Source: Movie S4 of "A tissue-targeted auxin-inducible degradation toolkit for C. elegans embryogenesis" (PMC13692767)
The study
The authors build C. elegans strains in which the plant protein TIR1(F79G) is made in chosen embryonic tissues, so that a protein carrying an AID degron can be degraded there when an eggshell-permeable auxin analogue (5-Ph-IAA-AM) is added. They apply it to the Rho kinase LET-502, a regulator of actomyosin contractility.

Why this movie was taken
It compares two embryos, both with AID::GFP::LET-502 (green) and an extrachromosomal array in which the lin-26 promoter, active in the epidermis, drives TIR1(F79G) together with mCherry::H2B (red, nuclei of expressing cells). Top: no auxin (-AUX). Bottom: 300 µM auxin (+AUX). Fluorescence is overlaid on brightfield to show embryo shape. Spinning-disk confocal, 60X; the methods give 20-minute intervals for this type of filming. No clock or scale bar is visible in the frames supplied.

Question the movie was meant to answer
How do the green signal and the shape of the embryo change over development with and without auxin?

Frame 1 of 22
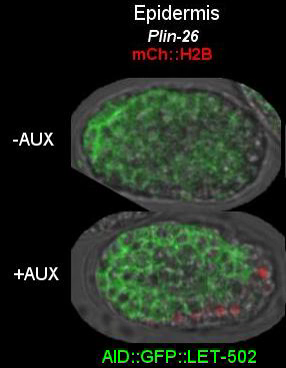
Before a worm embryo can lengthen, its epidermal cells must spread over and enclose it, then squeeze it circumferentially. From other work, LET-502/Rho kinase powers this squeeze by promoting myosin light-chain phosphorylation and restraining myosin phosphatase (PMC6027879). Tension arises mainly in the lateral seam cells, while circumferential actin bundles in dorsal and ventral epidermis help turn it into elongation along the body axis. Here, TIR1 made in lin-26-expressing cells should, once auxin analogue is present, send AID::GFP::LET-502 to the proteasome in those cells only, testing whether the epidermis itself needs the kinase.

Both embryos are still compact ovoids, so elongation has not begun; they are probably near epidermal formation or early enclosure. LET-502 is widespread in both, and in the treated embryo it outlines cells and fills cytoplasm around dark nuclei. There, H2B-marked nuclei line one side and one end, presumably young epidermis, and the cells around them hold little GFP while internal neighbours stay bright. Degradation could already be under way, but the untreated embryo has an equally GFP-poor surface layer along one flank while showing almost no H2B signal. Young epidermis may therefore simply hold little LET-502, and low GFP in marked cells does not yet show depletion.

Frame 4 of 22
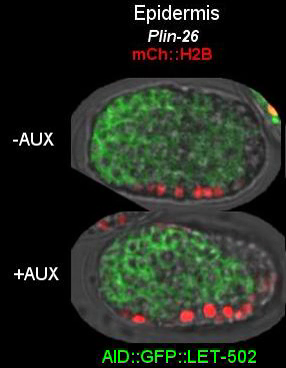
The young epidermis is maturing in both embryos, before any elongation. The untreated embryo has now switched on the lin-26 promoter: H2B nuclei, faint at first, brighten into a row along one flank, probably dorsal. Its earlier lack of H2B was therefore probably a matter of stage, and the treated embryo appears somewhat ahead.

In the treated embryo, the marked nuclei become brighter and more widely spaced, with one flattened nucleus farther toward the GFP-rich end. Growing, rearranging epidermal cells could produce this, though a changing optical section could too. LET-502 remains strong inside, while the marked rim and one end stay GFP-poor, as expected if TIR1 is acting there.

However, the untreated embryo's H2B-marked cells also hold little GFP, and this flank was already GFP-poor before its H2B became visible. Young epidermis therefore probably contains little LET-502 at this stage; some TIR1 activity without auxin remains possible but would not explain the early state. Depletion is not yet separable from this low baseline. Both bodies remain ovoid, leaving the kinase's role in elongation untested.

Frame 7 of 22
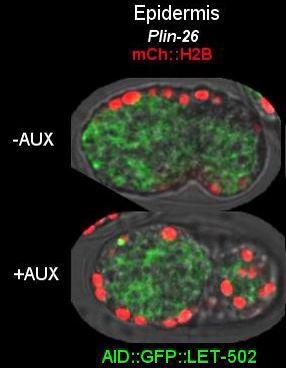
Both embryos are leaving the ovoid stage and starting to bend, the bean-to-comma step that opens elongation. The treated embryo indents first, and the untreated one follows one or two frames later, ending with a ventral notch. Both are probably rolling in the eggshell as well. In the untreated embryo the first row of H2B-marked epidermis fades from one flank while a longer row appears on the other, and the notch forms on the flank the first row has left. That first row was therefore probably dorsal and has turned away.

The treated embryo now has marked nuclei along both sides of its head. A rounded, GFP-rich front (probably the head) is cut off in section from a small tail portion ringed by marked nuclei. A plane passing through the head and the turned-under tail partway through a roll would look like this, so I do not read it as a constriction. A strong LET-502 patch at the notch shrinks inward and disappears, perhaps contracting ventral cells or their loss from focus. In other work, epidermal pocket cells and the neuroblasts beneath them need LET-502 to gather myosin during ventral enclosure (PMC13072950).

Starting to bend therefore does not reveal a block, though residual kinase could suffice. Marked cells remain GFP-poor in both embryos, so depletion is still not cleanly separated from baseline.

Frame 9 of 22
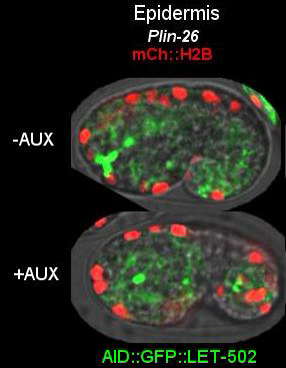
Both embryos are bending ventrally, so treated epidermis has not prevented this first shape change. The untreated notch becomes a deep fold as the tail curls beneath the trunk, roughly comma to early 1.5-fold. In the treated embryo, an open ventral cleft now separates head from tail while GFP-poor, granular tissue joins them dorsally, as expected of a turned tail cut in section. Its outline has changed less than the untreated embryo's, but one plane cannot measure elongation.

LET-502 is also becoming concentrated inside. In the untreated head, a strip at the surface gives way to a branched patch extending inward, perhaps where cells of the forming mouth and pharynx gather and constrict. In other work, the arcade cells that build the mouth form a myosin-rich anterior rosette at about this time (PMC13072950). The treated embryo develops compact foci in the head, and a small ring, then clumps, in the tail. These could be organ-lining cells or dying cells. Their brightness shows that non-epidermal cells probably keep the kinase under auxin, while marked epidermis remains dim in both embryos.

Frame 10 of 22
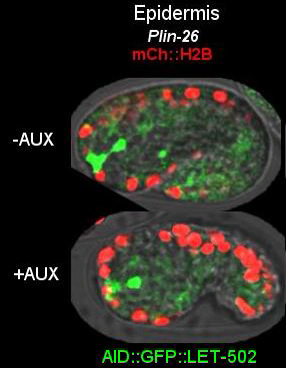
The untreated embryo is now lengthening while the treated one remains near comma stage. With the eggshell fixing the available space, the untreated tail has advanced toward the head beneath the trunk, closing the notch into a slanted fold lined by epidermal nuclei. The treated embryo keeps a broad head, short tail and open ventral cleft. Because it began bending first, a younger age alone is an unlikely explanation; weak circumferential squeezing after epidermal LET-502 loss fits, though one interval is not proof of arrest.

A continuous dorsal series of H2B nuclei now joins treated head and tail, as in a side view of a bent body. Their sudden crowding probably reflects a roll or focal shift, not division.

Both heads now show LET-502 at the anterior tip and in a deeper focus, linked by a strand in the untreated embryo. The diffuse kinase inside both heads drops by a third or more in the same interval, so it may be gathering into foci rather than responding to auxin. This shared pattern favours the developing mouth and pharynx over dying cells, and suggests internal organs retain the kinase. Epidermal GFP remains too dim in both to show depletion clearly.

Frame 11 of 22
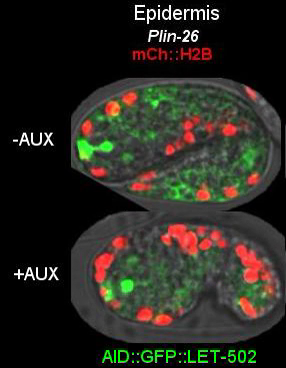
The untreated epidermis keeps elongating the body, while the treated embryo has almost stalled. In one interval the untreated tail slides forward beneath the head by roughly a fifth of the eggshell's length, and the fold becomes a long cleft between two nearly parallel body limbs, approaching 2-fold. Marked nuclei line the trunk side of the cleft, and two at the tail tip look stretched along the body axis. The embryo has probably also rolled, because its dorsal nuclei have changed position.

The treated embryo keeps its broad head, short tail and open ventral cleft, with nuclei still crowded. A second interval without lengthening strengthens the case for weak epidermal squeezing over simple delay.

LET-502 persists at the anterior tip and the deeper focus in both heads, as expected if these are non-epidermal. In the untreated tail it outlines small cells, and some GFP reaches the surface near marked nuclei, whereas the treated tail's rim stays dim. This is the first hint of an epidermal difference, though overlapping internal tissue could contribute.

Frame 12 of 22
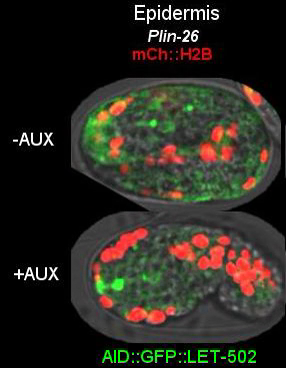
The untreated epidermis has now lengthened the worm to about 2-fold, with the two body limbs filling the eggshell and the dark cleft between them largely closed in this section. The head's bright mouth-pharynx pattern gives way to diffuse LET-502, and marked nuclei now lie across the trunk, so the embryo has probably rolled. In other embryos muscle twitching starts around this stage, but these frames cannot show its cause.

The treated embryo remains at comma stage for a third interval. Its tail shifts slightly and the ventral cleft stays open, while nuclei now run almost continuously from trunk into tail, further supporting a turned tail. Its anterior tip and deeper focus keep LET-502, now faintly linked as in the untreated head, so internal organ development probably continues despite failed lengthening.

A thin LET-502 line now follows the untreated body surface beside a marked nucleus, with no counterpart in the treated embryo. This strengthens the epidermal difference, though body-wall muscle lies just beneath and could contribute.

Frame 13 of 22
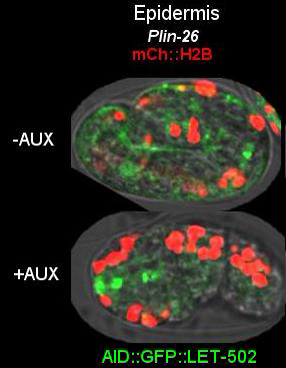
The untreated embryo keeps extending and changing posture inside the eggshell, now probably a little beyond 2-fold. Nearly all its marked nuclei have changed position in one interval, and a new notch separates two body regions near one end, so it has rolled or moved; muscle-driven movement is plausible but not shown. A thin LET-502 line now runs lengthwise through the embryo beside a marked nucleus and continues as a faint body edge. It probably marks epidermal surfaces where the folded limbs touch, although a gut or pharyngeal lumen could look similar.

The treated embryo still has comma-like proportions, with a broad head and short rounded tail. A dark furrow now interrupts the marked nuclei joining trunk and tail, most likely a different slice through the turned tail rather than a real separation. LET-502 persists at the anterior tip and deeper focus, and faint foci farther inside brighten into a clear pair. These probably belong to the developing pharynx: a companion embryo without auxin shows a row of such spots running inward from the mouth. This supports continued non-epidermal expression while the rim stays dim.

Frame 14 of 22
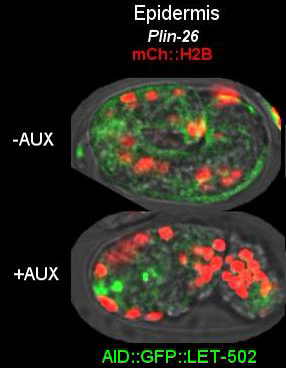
The untreated embryo keeps changing posture as a folded, elongating worm, while the treated one still has not lengthened. In the untreated embryo nearly every marked nucleus has moved again, the notch is gone, and the body curves around a dark lens-shaped gap edged by LET-502. This favours my reading of the earlier lengthwise line as touching body surfaces rather than a lumen. Some nuclei look smeared, as movement during exposure would cause, so muscle twitching is plausible. A broad LET-502 band now follows the outer curve, probably epidermis with underlying muscle; the treated embryo has no matching band.

The treated embryo keeps its head, cleft and short tail. Its anterior and deeper LET-502 foci barely move, yet more rounded nuclei crowd the trunk-tail junction and tail. Posterior twisting or a new section is likelier than division, and the crowding fits epidermis that has not stretched. LET-502 is again visible in the tail, where it had been present at comma stage and then dropped out of the section. It may be internal hindgut tissue, though incomplete epidermal depletion is possible.

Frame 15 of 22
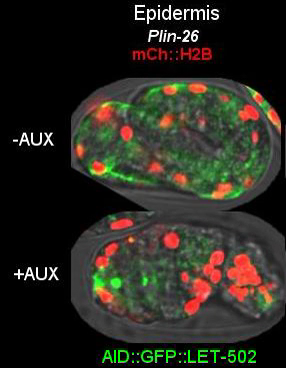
The untreated epidermis now clearly keeps LET-502 while it shapes a long, folded worm. Thin, bright LET-502 lines follow the body surface in at least three places, running right up to or around flattened H2B-marked nuclei. That fits epidermal cortex or junctions better than underlying muscle, though one section cannot exclude muscle. Because these marked cells should also make TIR1, their GFP argues against substantial TIR1 activity without auxin. The body has also changed posture again, pushing one rounded region toward the eggshell end and opening a notch, as movement or rolling would do.

The treated embryo remains comma-like, with its short tail and open cleft. Most of its surface next to marked nuclei lacks such lines, while the anterior tip and deeper foci stay bright, as tissue-restricted depletion predicts. Nuclei leave the section along the ventral head and appear beside the cleft, probably through a slight roll or focal shift. The ventral head edge looks lumpier, possibly poorly tensioned epidermis, but this is not yet evidence of rupture.

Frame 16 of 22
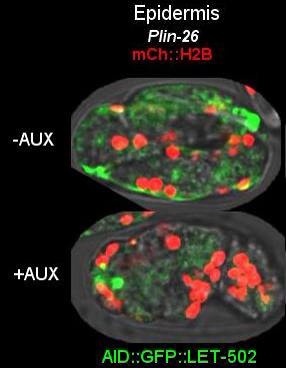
The untreated embryo is still turning and flexing as a folded worm, whereas the treated one remains comma-like with no added length. In the untreated embryo almost every marked nucleus has moved, and a broad dark gap between the body limbs is now lined by epidermal nuclei. This supports repeated rolling or muscle-driven movement, although the plane cannot measure how much length was gained.

LET-502 still forms a thin line along the untreated outer body surface, directly outside three rounded marked nuclei, so retention in the epidermis holds up in a new section. A much brighter, elongated patch appears near one eggshell end, with a branched one near the other. These are probably internal tissues such as mouth or hindgut rotating into view, or tightly folded surfaces, rather than rapid new synthesis.

The treated embryo's crowded posterior nuclei barely move. Its deepest pair of foci disappears and the anterior tip signal shrinks, while the neighbouring focus persists; a slight section change is likelier than spreading degradation. Most of its rim still lacks LET-502 lines.

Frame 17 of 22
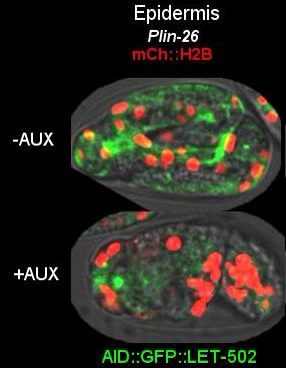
The untreated worm has refolded inside its eggshell, while the treated embryo stays at its comma-like shape. Nearly every untreated H2B nucleus has shifted, and a narrow, rounded body region with nuclei at its rim now projects toward one eggshell end. A LET-502-edged boundary sets off another region at the opposite end, so the section probably crosses several folds of a long body, although this cannot measure added length.

The bright patches at the untreated embryo's ends have gone, supporting rotation through the section over new synthesis. LET-502 now lines both sides of the gap between body limbs, and a strong bent band lies against an elongated epidermal nucleus. This again fits retention in the epidermis, though the band could include a tangentially cut fold or internal tissue.

The treated embryo's deeper LET-502 focus holds its place and a fainter one reappears farther inside, supporting a focal change rather than spreading degradation. Its posterior nuclei remain crowded and most of its rim stays dim, consistent with depleted epidermis that cannot squeeze the body longer.

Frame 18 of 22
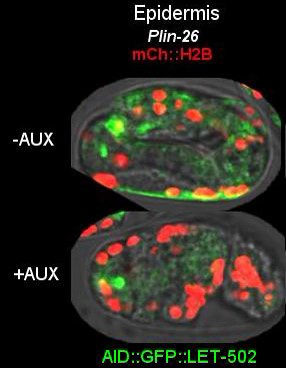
The untreated epidermis shows its clearest LET-502 so far. A thin, continuous line follows the outer body surface for about half the eggshell's length and passes outside a row of flattened, marked nuclei. This layer is so thin and close to the nuclei that epidermal cortex is much likelier than underlying muscle. The nuclei may belong to seam cells, where other work places most of the tension, but H2B cannot identify them. The line probably came into view as the worm turned, since the previous bent band is gone and nearly every nucleus has moved.

The treated embryo now offers a matched view: a slight roll or focal shift brings a row of marked nuclei into profile along the head's outer edge, yet no LET-502 line accompanies them. The neighbouring deep focus stays bright, so the difference fits epidermis-restricted depletion better than poor detection. Its short tail, open cleft and crowded posterior nuclei persist, so there is still no lengthening.

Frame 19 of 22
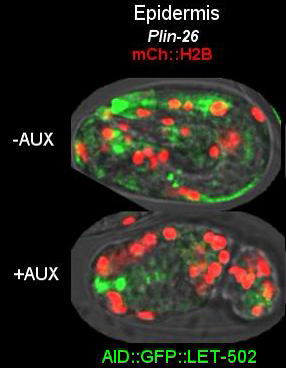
The untreated worm has refolded again: the previous long surface line is now seen only along one curved end of the body, and nearly every marked nucleus has moved. On the opposite flank, LET-502 appears as broader patches, one of them surrounding a large H2B-marked nucleus. These may be epidermal cells cut obliquely rather than edge-on, so kinase still seems abundant in the marked tissue. Uneven levels could mean that seam cells hold more than their neighbours, but tilt could also explain this.

The treated embryo remains short, with a broad head, a rounded tail and an open cleft. Its nuclei shift more than usual, probably through a roll or focal change; twitching is possible. LET-502 at the anterior tip and deeper focus is again bright and almost joined, with small paired streaks farther inside along the same line. That alignment favours the mouth and developing pharyngeal lumen, and the streaks' return weakens the idea of spreading degradation. Tail LET-502 near marked nuclei could be hindgut or incomplete depletion, while most of the rim stays dim.

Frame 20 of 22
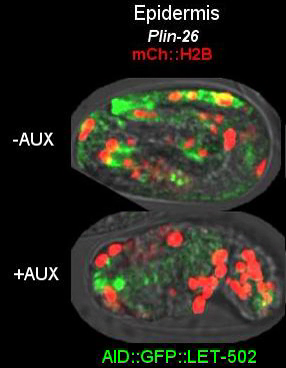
The untreated worm keeps abundant LET-502 in its epidermis while it turns less than before. The flank with broad LET-502 patches stays in view, and the signal now forms a nearly continuous band around three marked nuclei. Seeing kinase around the same flank's nuclei in consecutive frames makes epidermal retention more secure, though a tilted cut could widen the band. Nuclei elsewhere still shift and the opposite surface line fades, as local bending or a small roll would produce.

The treated tail now joins the trunk across their dorsal side, with the cleft opening ventrally like a wedge. This further supports a turned tail rather than a pinched-off one. The tail looks slightly longer, but a new section explains that better than resumed elongation. Its nuclei remain crowded, and the head's dorsal row partly blurs out of focus. The mouth-pharynx foci stay put while most of the rim remains dim, so organ expression still persists without epidermal squeezing. Tail LET-502 again lies beside marked nuclei, leaving hindgut or incomplete depletion possible.

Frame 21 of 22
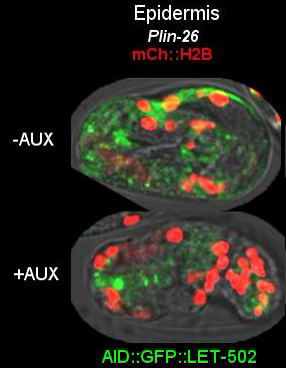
The untreated worm has refolded again, and its epidermis still holds abundant LET-502. The kinase band persists along the same flank for a third frame. It now fills the space between four large marked nuclei, then tapers into a thin line along the outer surface past another. Broad signal running into an edge-on line favours one epidermal sheet cut first obliquely, then in profile, over underlying muscle. The nuclei are well separated, as in a stretched epithelium. Fine GFP speckles elsewhere could be LET-502 in internal tissue or autofluorescent gut granules. A pale lengthwise line without GFP could be a lumen or touching body surfaces.

The treated embryo has not lengthened: its head stays broad, its cleft open and its posterior nuclei crowded, so last frame's slightly longer tail was probably a section effect. The anterior tip dims, but the deeper focus and paired streaks remain aligned, as expected for developing mouth and pharynx. Most of its rim lacks LET-502, while the tail signal beside marked nuclei remains unresolved.

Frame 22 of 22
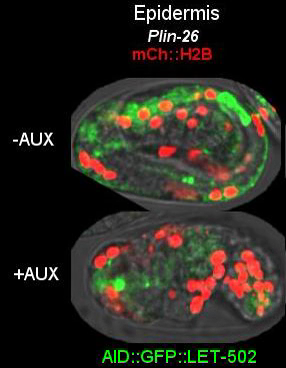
The untreated epidermis ends the movie enclosing a long, folded worm and still rich in LET-502. The worm has refolded, and its outer limb now curves around an inner one. Kinase surrounds well-spaced H2B nuclei along one flank for a fourth frame, and a thin surface line passes outside nuclei on the opposite curve. A new, very bright elongated patch contains no visible marked nucleus. It may be one strongly expressing cell or internal tissue turned into view, so I would not count it as epidermal. Epidermal nuclei beside the pale lengthwise gap favour touching body surfaces over a lumen.

The treated embryo finishes comma-like, with a broad head, open cleft and crowded posterior nuclei. LET-502 persists at the mouth-pharynx foci but hardly along the rim; the tail signal remains unresolved. Together, the embryos support epidermal LET-502 driving elongation rather than initial bending, although residual early kinase could have allowed bending. One embryo per condition cannot exclude effects of the auxin analogue itself.

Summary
LET-502/Rho kinase is known to drive myosin contraction in the epidermis, which squeezes the embryo circumferentially and lengthens it within the eggshell. Times assume 20-minute intervals from frame 1.

Both embryos began as ovoids with widespread LET-502. The treated embryo already had H2B-marked, GFP-poor surface cells; in the untreated one the lin-26 promoter came on faintly from about 20 min and clearly by 60 min, in a flank that was GFP-poor beforehand. Both bent ventrally at about 80–160 min, the treated embryo first, and probably rolled. The untreated tail then advanced beneath the head (180–200 min), and the body reached about 2-fold near 220 min. It later refolded repeatedly, probably through rolling or muscle activity. LET-502 lined its epidermal surface, most clearly from about 280 to 420 min.

The treated embryo stayed near comma stage from 180 to 420 min, with a broad head, short tail and crowded posterior nuclei. Its head foci kept LET-502, probably in the developing mouth and pharynx, while most of its rim stayed dim. From other work, let-502 mutants likewise arrest early in elongation, and neither head nor tail narrows (PMC6027879, PMC3986101).

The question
The movie answers the shape question clearly for these two embryos and the GFP question partly. Without auxin, the embryo bends, elongates and folds (frames 10–12, 14, 22). With auxin, it bends but does not visibly elongate (frames 10–22).

Widespread early LET-502 becomes more patterned in both, and diffuse head signal falls by about half in both by frames 10–11. Without auxin, the bright share of the area around marked nuclei rises from under a tenth (frame 11) to about a third (frames 17, 20, 21); with auxin it stays below a tenth while internal foci persist. This supports tissue-restricted depletion. However, young epidermis is GFP-poor in both, even before H2B appears in the untreated embryo, so early loss cannot be shown. Tail signal in the treated embryo is unresolved, and there is one embryo per condition, in changing sections. Companion films help: a lin-26 array embryo with a different degron target still folds in 50 µM auxin, but that is a lower dose than the 300 µM used here.

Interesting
1. The treated embryo bends before failing to lengthen, and its posterior epidermal nuclei stay crowded. In the companion RNAi film, let-502(RNAi) and gfp(RNAi) embryos with little GFP also bend and then lengthen poorly, without auxin. Bending may therefore need little LET-502, or residual kinase may suffice. The sequence is fairly certain, the cause is not. Earlier auxin addition, GFP quantification and junction imaging in 3D would test this.

2. Untreated epidermal LET-502 becomes conspicuous only after elongation starts (rising from frame 12, clear by frame 15). Surface lines also brighten late in the companion film's RNAi control, described without a TIR1 array. Epidermal cells may accumulate or cortically recruit the kinase as tension rises, but changing sections could contribute; confidence is moderate. Volumetric imaging with a seam marker would test it.

3. LET-502 concentrates in compact foci at the anterior tip and deeper in both heads (frame 10), persisting under auxin. The companion control shows a row of such foci running inward from the mouth, fitting a mouth, pharynx and gut lumen. In other work, mouth-forming arcade cells gather in a rosette rich in myosin and PAR-6 (PMC13072950), so LET-502 may drive apical constriction there. The pattern is secure, its identity moderately so. Co-labelling with PAR-6 and pharynx-specific LET-502 degradation, scored for lumen defects, would test this.

